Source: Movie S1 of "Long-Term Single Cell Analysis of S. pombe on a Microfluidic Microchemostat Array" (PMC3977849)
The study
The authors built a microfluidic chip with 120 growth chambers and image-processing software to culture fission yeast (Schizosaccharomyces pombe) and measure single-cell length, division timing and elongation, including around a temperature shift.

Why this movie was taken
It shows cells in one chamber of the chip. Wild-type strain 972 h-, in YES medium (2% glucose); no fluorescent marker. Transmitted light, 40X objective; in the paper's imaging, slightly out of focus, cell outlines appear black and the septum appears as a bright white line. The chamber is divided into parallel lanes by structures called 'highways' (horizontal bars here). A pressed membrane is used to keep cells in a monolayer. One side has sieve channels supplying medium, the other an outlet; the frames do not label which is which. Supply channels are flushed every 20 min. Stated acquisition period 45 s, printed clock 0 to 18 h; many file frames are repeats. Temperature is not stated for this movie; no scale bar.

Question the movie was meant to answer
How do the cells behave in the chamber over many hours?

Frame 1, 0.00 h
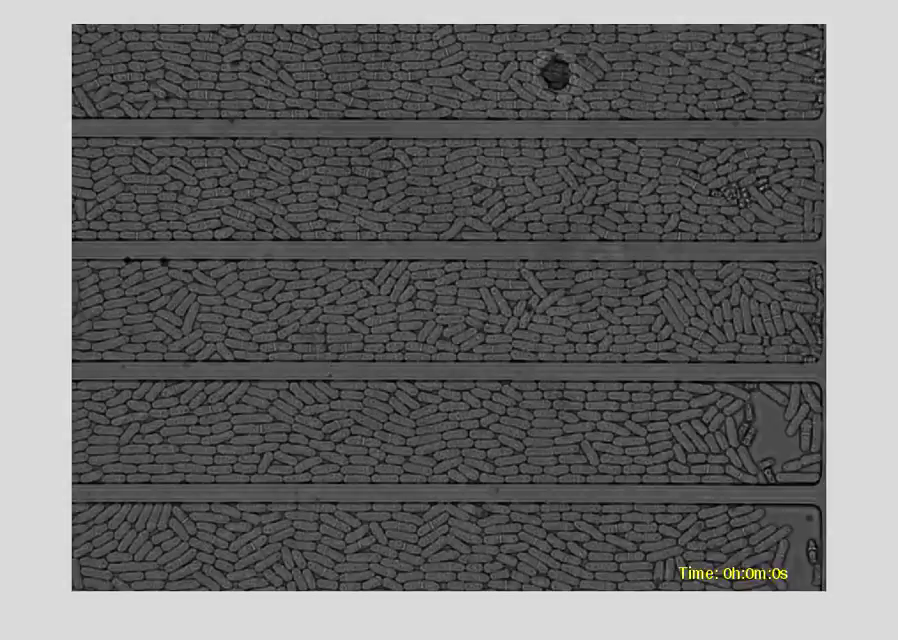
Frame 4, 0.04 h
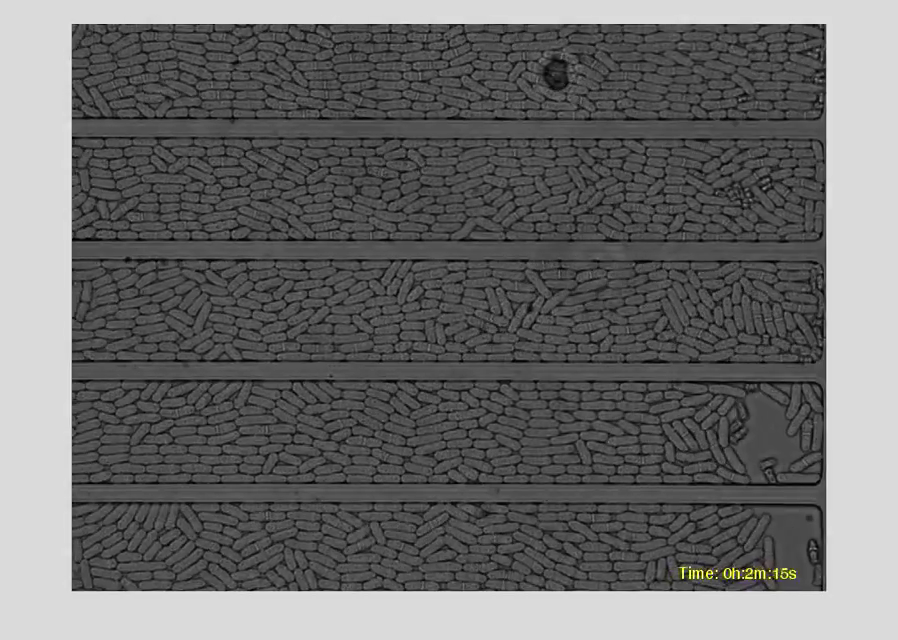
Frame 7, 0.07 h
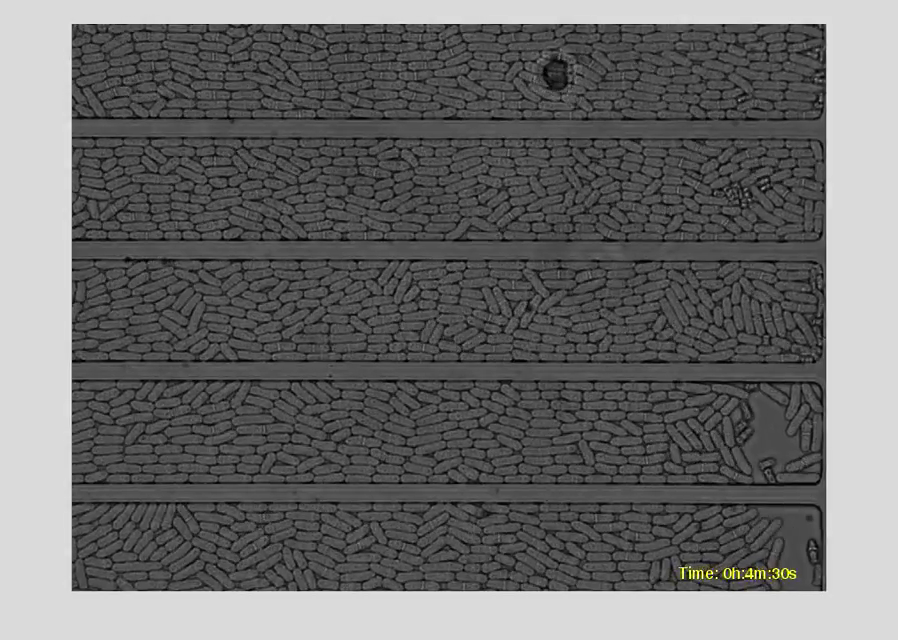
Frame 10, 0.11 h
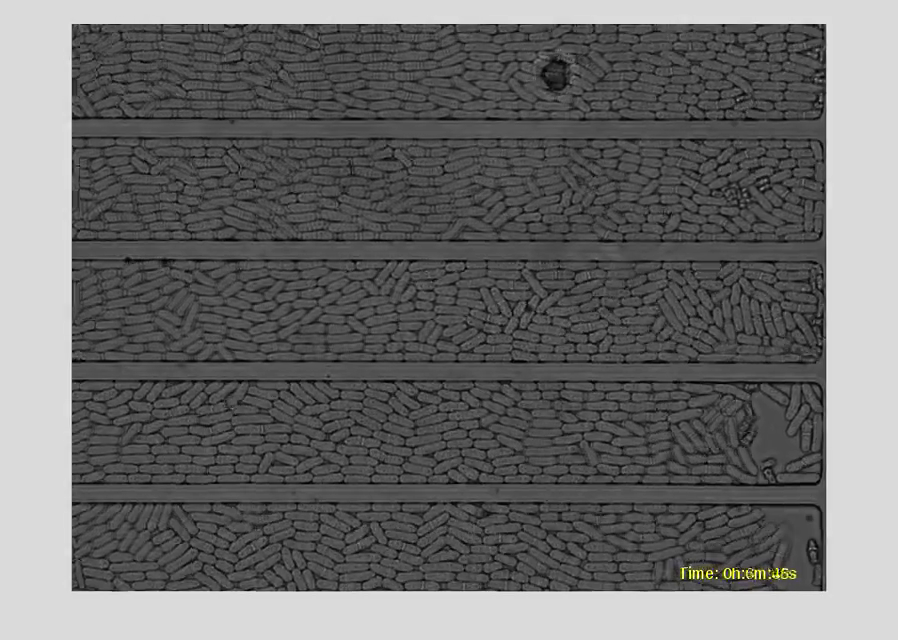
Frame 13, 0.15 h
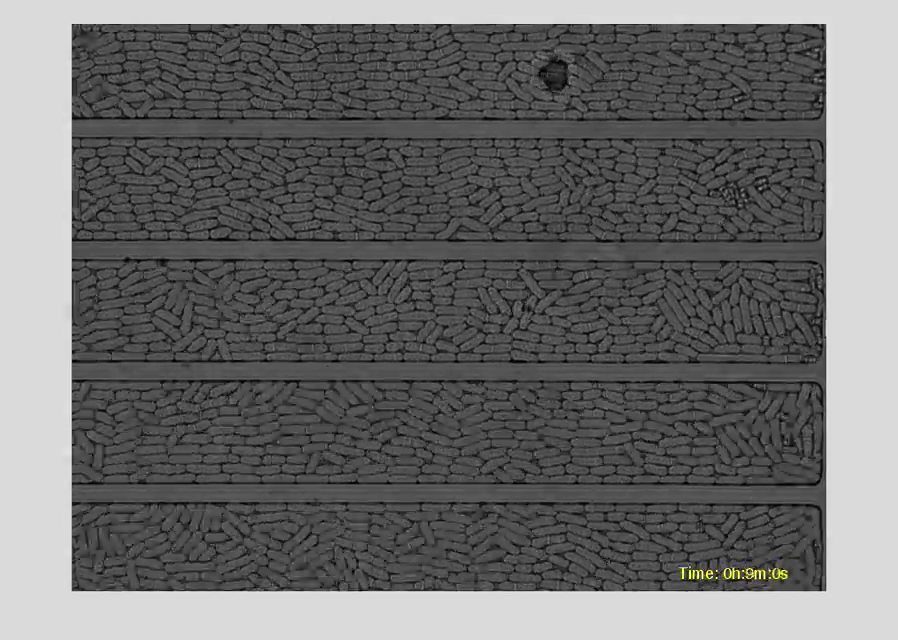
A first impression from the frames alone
Partial division waves recur once per generation, stay in phase across separate lanes and grow stronger. Seen: rods look long and then short and brick-like together in every lane (short near 12.85, 14.9 and 16.96 h; longer near 15.94 and 18.0 h). The notes measured waves about 2.07 h apart that roughly doubled in strength over 18 h. Established: variable cycle times normally spread the phases of a population, so synchrony should decay. Inference: descent from a few cells near each closed end could make each lane more uniform in phase, but would not by itself keep five separate lanes together. A shared starting phase combined with size control and lineage narrowing, or a common medium, temperature or pressure cue, could do so.

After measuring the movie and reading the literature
Packed yeast lanes slip into step, dividing together
In one chamber of fission yeast, cells in five walled-off lanes begin out of step and end up lengthening and dividing in shared two-hour waves; timing is passed along within each lane as cells flow from its closed end, but why separate lanes agree is unsettled.

What is not settled comes first. This is one chamber with five lanes. No lineages were tracked, no temperature record is available, and locking to the 20-min flush was not tested. The cause of agreement between lanes is therefore unknown.

Fission yeast lengthen, pause, divide into two short cells and start again, so the average length of an unsynchronised population should stay flat. Here it does not. In 5 of 5 lanes, cell length rises and falls about every 2.07 h over 18 h. The speed at which cells are pushed along the lanes, which uses no outlines, has nearly the same rhythm. The waves are real. Septum counts support them only weakly.

The first reading was wrong that lanes stay in phase. They become in phase: coherence is 0.23-0.35 in the first three hours and 0.94-0.98 at 15-16 h. The field-wide swing grows about fourfold, but lanes rise on average only from 1.9 to 2.75 px, strongly in 2 of 5. The modulation of stretching rate does not grow.

Each lane is closed at one end and works as a conveyor, doubling its stretch every 2.02 h. Within a few generations it should be filled by descendants of cells near the wall. If timing is inherited, phase should travel with the cells, and it does: a site's phase matches its own lane's upstream position best (0.84, 0.77, 0.90), the same place in that lane less (0.50, 0.61, 0.73), and other lanes least (0.29, 0.34, 0.69). These site pairs overlap and were not tested for significance. The wave does not strengthen as it travels.

Inheritance does not fully explain why lanes agree. Lane 3 fits: its wall already matched its neighbours. Lane 4 does not: its weak wall phase was opposite until about 6 h, then moved into line. Wall phases agree better than random in every window (p 0.0008-0.035, overlapping and uncorrected), and a simple model of independent lanes gave smaller waves and rarely such agreement. Against strong coupling, lane 1 wandered at 11-12 h and the wall strips spread again at 14.5 h. Common history, chance and a weak shared cue all remain.

The paper calls its cells unsynchronised and expects rapid loss of synchrony; Figs 1, 4 and 5, which I opened, show no lane phases. Movie S2 is a tentative repeat of the rhythm: division marks recur every 134 frames, but its lengths show none and its doubling is 155-165 frames. Inherited timing is known in kind, for example in synchronous deaths of related fission yeast (PMC5478097). The practical lesson, for this chamber, is that neighbouring cells are not independent samples of the cell cycle.

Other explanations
(1) Common recurring cue (temperature, medium, pressure) or coupling between cells: about 25% as a contributor. For: between-lane R rises to 0.94-0.98; other-lane prediction rises 0.29 to 0.69; wall-strip R has p = 0.024, 0.035, 0.028, 0.011, 0.005, 0.0008, 0.025 in 7 of 7 windows (overlapping windows, uncorrected, null of random phases); lane 4's wall moved into line; the independent-lane model gave R > 0.94 in under 1% of random-start draws, and 20-24% only with shared start and growth noise cut to 6% (model omits strong lateral mixing and loss of founders). Against: own-lane ancestry predicts phase better in all three periods; lane 1 ran off to about -0.3 h at 11-12 h; wall-strip R falls back from 0.97 to 0.82 at 14.5 h, phases -0.51 to about -1.05 h.

(2) One temperature shift or shock near 5-6 h: about 8%. The mean length fell quickly just before 6.3 h and lane 4 came into line then. Against a lasting shift: stretching rate is steady (0.333, 0.333, 0.316, 0.323/h). A mild, brief shock is not excluded.

(3) 20-min flush setting a six-flush rhythm: about 3%; only a small 20-21 min bump in flow. Not properly tested.

(4) Focus, splice or segmentation artefact: under 2%. Lanes in the same images had opposite phases early, and flow shows the rhythm.

(5) Chance alignment of five founder groups: about 15%; a version of (b), not an alternative to (a).

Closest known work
Nearest opened: PMC3977849 (source). Same device and movie; sister doubling times correlate, and rapid loss of synchrony is expected. Left as new: waves of length in 5 of 5 lanes of one chamber, with lanes going from out of step to nearly in step.
PMC5478097 (opened, keyword passages only): in microfluidic culture of fission yeast, descendants of a common ancestor die synchronously while neighbours divide normally. Same logic of timing inherited by lineage; different event, and no division waves in the passages read.
PMC10718426 (not opened, abstract opening): modified Moran model of cells expelled from an open microchannel; similar geometry, cell-cycle phase not mentioned there.
PMC4241679 (not opened, abstract opening): model in which signalling between cell-cycle phases clusters or synchronises cells; a framework for rival 1.
PMC6303410 (not opened, abstract opening): metabolic cycling in single budding yeast; different organism and readout.
The search was limited to open papers and title/abstract matching, so theory on inherited cell-cycle phase may have been missed.

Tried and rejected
First two segmentations over-split or merged cells and were discarded; final settings checked by overlay in a check. Septum detector: first threshold found almost none; lowered threshold gave weak support with unstable phase, 0-12 h only. Movie S2 length from green outlines showed no rhythm, with too few cells to count as a clean negative. S2 stretching did not match its division period. Flow peaks at 5.5 and 11 min are probably file-timing effects and unused. The independent-lane simulation did not reproduce the observed amplitudes; it is too simple to set a probability, but it counts against the simplest takeover account. Not done: lineage tracking at the wall, locking of divisions to the flush, significance test for the ancestry comparison.

